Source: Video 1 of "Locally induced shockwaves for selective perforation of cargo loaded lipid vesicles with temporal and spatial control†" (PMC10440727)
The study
The authors focus the near-infrared laser (1064 nm) of optical tweezers on an opaque, light-absorbing microparticle (2.8 µm, streptavidin-coated polystyrene containing iron oxide) and test what this does to nearby giant unilamellar vesicles, which are artificial lipid-membrane spheres, not cells.

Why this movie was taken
It is an example of a vesicle made of egg yolk phosphatidylcholine (EPC), whose membrane is in the liquid phase at room temperature; the study also used gel-phase DPPC vesicles. The vesicle was filled with sucrose solution containing Alexa 488 dye and placed in dye-free glucose solution. Single panel, apparently widefield fluorescence, 60x water immersion objective; grey level reports the dye. The microparticle is not labelled in the frames. Laser power was between 1 and 5 mW; the moment of illumination is not given. Playback is three times real time; the frame interval is not stated and no clock is printed. Scale bar 10 µm.

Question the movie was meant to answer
Does the vesicle or its dye content change around laser illumination of a nearby microparticle, and if so how and when?

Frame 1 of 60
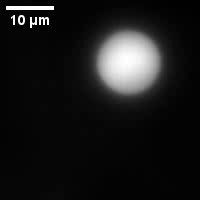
The EPC vesicle is intact and holding its cargo: Alexa 488 fills a sphere about 13 µm across, while the surrounding glucose solution stays nearly dark. The wall is presumably a single bilayer of phosphatidylcholine, only a few nanometres thick, and is not itself labelled, so the dye marks the enclosed water and shows the membrane only as the edge of the dye. Alexa 488 is charged and hydrophilic and sucrose crosses lipid slowly, so both stay inside unless a pore opens. The signal is brightest at the middle and falls toward the rim, as expected when widefield light sums the dye through the depth of a ball, so it does not indicate a concentrated core.

The round outline fits a closed fluid bilayer with no visible deformation. In liquid-phase EPC the lipids diffuse sideways, and in other work pores in such membranes often reseal because line tension at the pore edge pulls them shut.

The experiment asks whether a laser-heated, iron oxide-loaded particle nearby can breach this barrier, perhaps through heat, a vapour bubble or fluid flow. Slow dimming at constant size would suggest leakage through pores, or bleaching; abrupt loss with a spreading dye cloud would suggest rupture. The unlabelled particle cannot be located here, and nothing shows whether the laser is on.

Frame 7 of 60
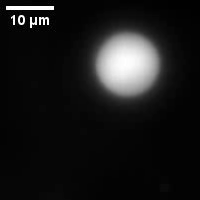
The vesicle is still sealed, and its barrier shows no sign of being breached over these frames. Alexa 488 stays as bright inside as before, the vesicle keeps its diameter of about 13 µm and its round outline, and no dye plume appears in the surrounding glucose. A rupture or a large, long-lived pore is therefore unlikely so far. A brief pore that resealed after losing very little dye could go unnoticed, particularly as the centre is close to the top of the grey scale.

The vesicle only wanders back and forth by roughly half a micrometre, without a steady direction. Thermal motion could move a free vesicle of this size that far within a few seconds, though weak flow or stage movement would look similar. This gives no evidence of a pull toward, or push from, a heated particle. The steady signal also means bleaching is slight so far, which makes this stretch a useful baseline for judging any later loss.

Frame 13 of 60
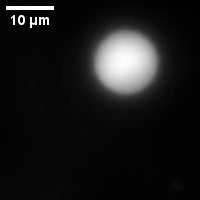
The vesicle keeps its membrane barrier: Alexa 488 stays inside at about the same brightness, the diameter holds near 13 µm, and no dye spreads into the glucose. Its outline stays circular, so the bilayer shows no sign of budding, collapse or lasting deformation. Bleaching still looks minor, though the near-saturated centre would hide a small loss. If the laser is already on, it has not yet caused detectable leakage, but nothing here says whether it is.

The vesicle again shifts only about half a micrometre. Meanwhile a very faint spot, roughly 2 µm across and more than 25 µm away, moves about 2.5 µm, mostly in the opposite sideways direction. Stage drift would carry both together, so the spot is probably a separate object, either diffusing or carried by local flow. It could be the microparticle, or equally a small or out-of-focus vesicle. It does not approach the dye-filled vesicle, so no contact between them is seen.

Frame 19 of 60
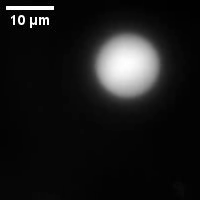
The EPC vesicle is still sealed and still holding its cargo. Alexa 488 stays about as bright inside, the diameter remains near 13 µm, and no dye plume enters the glucose. Size and brightness holding together argue against both a large pore and measurable shrinkage from lost volume, although the near-saturated centre could hide a slight loss. If a nearby particle is being heated now, it has not visibly opened this fluid bilayer.

The vesicle wanders in small back-and-forth steps and ends about 0.8 µm from where it was, slightly nearer the faint distant spot. This is only a little more than its earlier jitter, so diffusion, weak flow or stage drift would explain it better than a specific pull. The spot stays almost in place until the end, when it looks shifted and more ragged. At this faintness compression could produce that, so it neither identifies the spot as the particle nor shows a bubble forming.

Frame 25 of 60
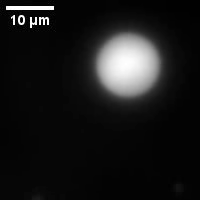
The EPC vesicle remains sealed. Its Alexa 488 content is about as bright as before, its diameter is still near 13 µm with a round outline, and no dye escapes into the glucose. It jitters by a few tenths of a micrometre and ends almost where it began, so the small shift toward the distant spot has not continued. That favours thermal wandering or weak drift over a steady pull, and gives no sign of strong flow or a bubble acting on the membrane.

The faint distant spot stays nearly in place and becomes compact, with its peak about twice as bright above background. A second faint spot, more than 30 µm from the vesicle at the edge of the field, brightens over the same few frames. Two separate objects sharpening together suggests a small change of focus or coarse encoding more than independent drift, although both could also have settled into the focal plane. Both glow, so they are more likely small dye-filled vesicles or debris than the opaque microparticle. The large vesicle does not change with them, so they are not evidence of leaked dye or of laser heating.

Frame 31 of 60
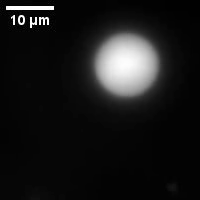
The EPC vesicle still holds its cargo halfway through the movie. Alexa 488 is about as bright inside, the outline stays round at about 13 µm and no dye plume enters the glucose, so this stretch shows neither rupture nor measurable leakage. The fluid bilayer also shows no lasting deformation. Either the laser is not yet on, or any heating reaching the membrane is too weak or too distant to open it detectably; the frames cannot separate these.

The vesicle jitters by a few tenths of a micrometre and ends about 0.3 µm from where it was. The faint compact spot, still about 27 µm away, moves roughly 1.3 µm, much farther than the vesicle. A smaller object diffuses faster, so thermal motion could explain this, though local flow remains possible. The second faint spot fades at the edge of the field, probably drifting out of view or focus, which fits a passing object better than released dye.

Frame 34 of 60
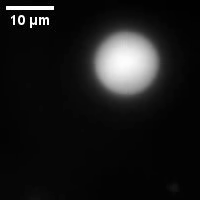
The EPC vesicle did not visibly change: it still holds its Alexa 488 at about the same brightness, in a round outline about 13 µm across, with no dye entering the glucose. The bilayer therefore remains an effective barrier, with no sign of a large pore, rupture or lost volume, although a slight loss could still be hidden in the near-saturated centre.

The vesicle moves about 0.4 µm, mostly away from the compact faint spot, which itself shifts by a similar amount in a different direction. Steps this small fit the earlier thermal wandering and give no evidence that the vesicle is being drawn in or pushed by a heated particle. If the laser is on, its effect has not yet reached this membrane detectably.

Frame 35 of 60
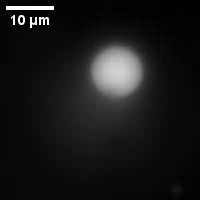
The EPC bilayer has been breached within a single frame interval: the vesicle has expelled Alexa 488 and is now a smaller sphere. Its diameter falls from about 13.1 to 10.5 µm, roughly half its volume, and a diffuse dye cloud spreads more than 10 µm into the glucose from one side. The centre dims about in proportion to the shorter depth of dye, suggesting that sucrose and dye left together as bulk fluid rather than being diluted by outside solution, though near-saturation and glow from the cloud make this approximate.

An opening facing the cloud is likely. The sphere that remains still holds dye at close to its former concentration, so the membrane has not come apart completely, but one frame cannot say whether the opening has closed. A sphere this size needs over a third less membrane, so lipid was probably shed or folded, unseen here.

The far side retracts by about 4 µm while the cloud side advances by about 1.5 µm, so the vesicle does not merely shrink: its centre moves about 2.7 µm toward the cloud. The distant spot does not follow, which argues against stage movement. Recoil from the escaping fluid would push the other way, so a pull on the membrane or local flow fits better. The laser-heated particle may lie on that side, but neither particle nor bubble is visible.

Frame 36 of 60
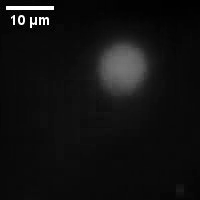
The vesicle is still losing its cargo, and dilution now appears to dominate over shrinkage. Alexa 488 signal at the centre falls by nearly half, while the diameter drops only slightly, from about 10.5 to 10 µm. The shorter dye path explains under a tenth of that dimming, so dye is probably diffusing out as glucose solution enters through an opening that stayed open, or reopened, for at least part of this interval. The softer edge suggests some defocus, which could exaggerate the loss; bleaching is unlikely after the long stable baseline.

The earlier dye cloud has largely dispersed, leaving a slightly raised glow across the field, as expected for a small, fast-diffusing molecule, and no new concentrated jet appears. The vesicle also moves about 1.5 µm away from the cloud side, reversing part of its previous shift. The distant spot moves about 1 µm in a similar sideways direction, so flow or stage movement shared by both could account for much of this, and recoil from outflow need not be invoked. The laser-heated particle is still not visible.

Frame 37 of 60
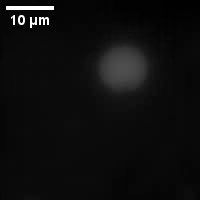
The vesicle keeps losing Alexa 488 with almost no further shrinkage, so its membrane is still leaky and the loss is probably diffusive. Signal at the centre falls by roughly another third while the diameter stays near 10 µm, so a shorter dye path cannot explain the dimming. Dye is most likely leaving through a pore as glucose solution replaces it, which strengthens the dilution reading from the last interval. The fraction lost is smaller than the near-half lost before. A weaker dye gradient alone would slow the absolute loss but not the fraction, so either the opening has narrowed or the last interval still included some other loss, such as bulk outflow or defocus.

The early cloud has dispersed and no new jet forms, so bulk expulsion seems to be over. The vesicle has also nearly stopped moving. The distant spot, in contrast, shifts farther away from the vesicle and dims, so local flow or a change of focus may still be acting there.

In other work neutral phosphatidylcholine vesicles reseal completely after electric pulses (PMC8188222), so continued leakage suggests something is keeping the pore open or reopening it, perhaps continued heating or contact with the unseen particle.

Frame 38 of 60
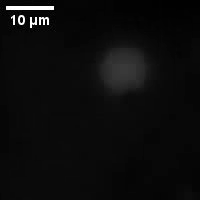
The vesicle goes on emptying through a membrane that is still leaky. Alexa 488 signal at its centre falls by roughly another third while the diameter stays near 10 µm, so dye is leaving without matching loss of volume, most likely exchanged for glucose solution. The fractional loss is about the same as in the last interval, as expected for diffusion through a pore of fairly steady size. This argues against a pore that is still narrowing, although defocus and coarse compression limit the comparison.

The vesicle remains a closed-looking, roughly round body, so the bilayer has not collapsed, and no plume forms outside, consistent with slow release that disperses quickly. It shifts only about 0.3 µm, within its earlier wandering. A small dark notch appears at its lower rim; it could mark the opaque particle or a local indentation, but its blocky edges make compression just as likely, so it does not locate the pore.

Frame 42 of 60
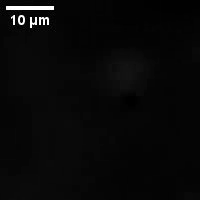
The vesicle is now nearly empty of dye, and its leak has not resealed during this interval. Alexa 488 signal at its centre, above background, falls by roughly three quarters in four steps, close to the earlier loss of about a third per frame. That fits continued diffusion through a pore of fairly steady size. A dim, roughly round dye-filled body remains, so the vesicle has not scattered, but its edge is now too faint to judge shrinkage.

The notch is probably the opaque particle: it resolves into a persistent dark disc about 3 µm across against the vesicle's rim, matching the 2.8 µm bead and the dark beads in the study's companion DPPC videos. It is unlikely to have been sitting in focus at this place all along and merely hidden, because the brighter glow here just before this interval would have shown it as a shadow. More likely it has just moved into the focal plane or up to the vesicle, perhaps drawn in by the laser trap. It then stays within about half a micrometre, as a trapped or membrane-bound bead would. Heating at this contact could help keep the pore open, though the pore is not visible and a bubble remains possible. The faint, bright distant spot is now a poor candidate for the particle.

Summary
The vesicle is a closed fluid bilayer of EPC holding Alexa 488 and sucrose in dye-free glucose solution; dye marks its interior, so loss reports a breach. No clock is printed, so times are frame numbers. Through frames 1-34 the barrier held: the vesicle stayed round, about 13 µm across and steadily bright, while jittering slightly. Between frames 34 and 35 it abruptly expelled fluid, throwing a dye cloud out from one side, shrinking to about 10.5 µm and moving about 2.7 µm toward the cloud. From frame 36, near 10 µm across, it lost about a third of its remaining dye per frame with little further shrinkage through frame 38, so exchange with outside solution through a persistent opening probably replaced bulk outflow. From frame 39 a dark disc about 3 µm across, probably the microparticle, sat at its rim. The dim round body was still recognisable at frame 44, and its dye reached background by about frame 49 without levelling off, so it did not reseal with detectable dye inside. The disc stayed near the same place to about frame 58. With no membrane label, whether an empty vesicle remains or the membrane finally collapsed is undetermined.

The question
Largely answered for what and when. Frames 34 and 35 bracket sudden shrinkage with dye expulsion, and frames 36-49 show continued loss to background without visible scattering. Thirty-four stable frames argue against bleaching or a slow spontaneous leak; some defocus may exaggerate the later dimming. The authors' caption calls this a vesicle burst after laser illumination, but the movie itself does not show the link: laser onset is unmarked, the particle is not seen before release, and no unilluminated EPC vesicle is shown. In the companion DPPC video one vesicle empties beside neighbours that stay bright, so such loss can be confined to one vesicle under this imaging. The mechanism, whether heat, a bubble, flow or membrane pulling, stays open.

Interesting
First, from frame 36 to 48 the dye decays almost as a single exponential, about 30% per frame on average, as a pore of steady size would give. In other work neutral phosphatidylcholine vesicles reseal completely after electric pulses (PMC8188222), and openings caused by laser-heated magnetic beads inside vesicles closed in about 67 ms, leaving a smaller sphere (PMC13062984). Here the sphere also shrank but kept leaking, so heating or bead contact may hold the pore open. Confidence is moderate. Turning the laser off mid-leak, with recorded frame times, would test this.

Second, shrinking from about 13.1 to 10 µm leaves some 40% less spherical membrane area, far more than bilayer elasticity allows. Lipid was probably shed, folded or gathered on the bead. The DPPC vesicle in the companion video empties without obvious shrinkage, which suggests that a fluid membrane can give up area where a gel one cannot, though this compares single vesicles. The loss is fairly certain if the dye edge marks the membrane; its destination is a guess. A membrane dye with confocal imaging would show it.

Third, the disc was not in focus at its later position when the breach happened: glow there was undimmed through frame 37, then blocked by frame 39. The bead may have acted from above or below the focal plane, or from elsewhere, and come into view afterwards, drawn by the trap or by lipid attached to it. Confidence is moderate for the late arrival in focus and low for the cause. Simultaneous brightfield imaging at several focal depths would test it.

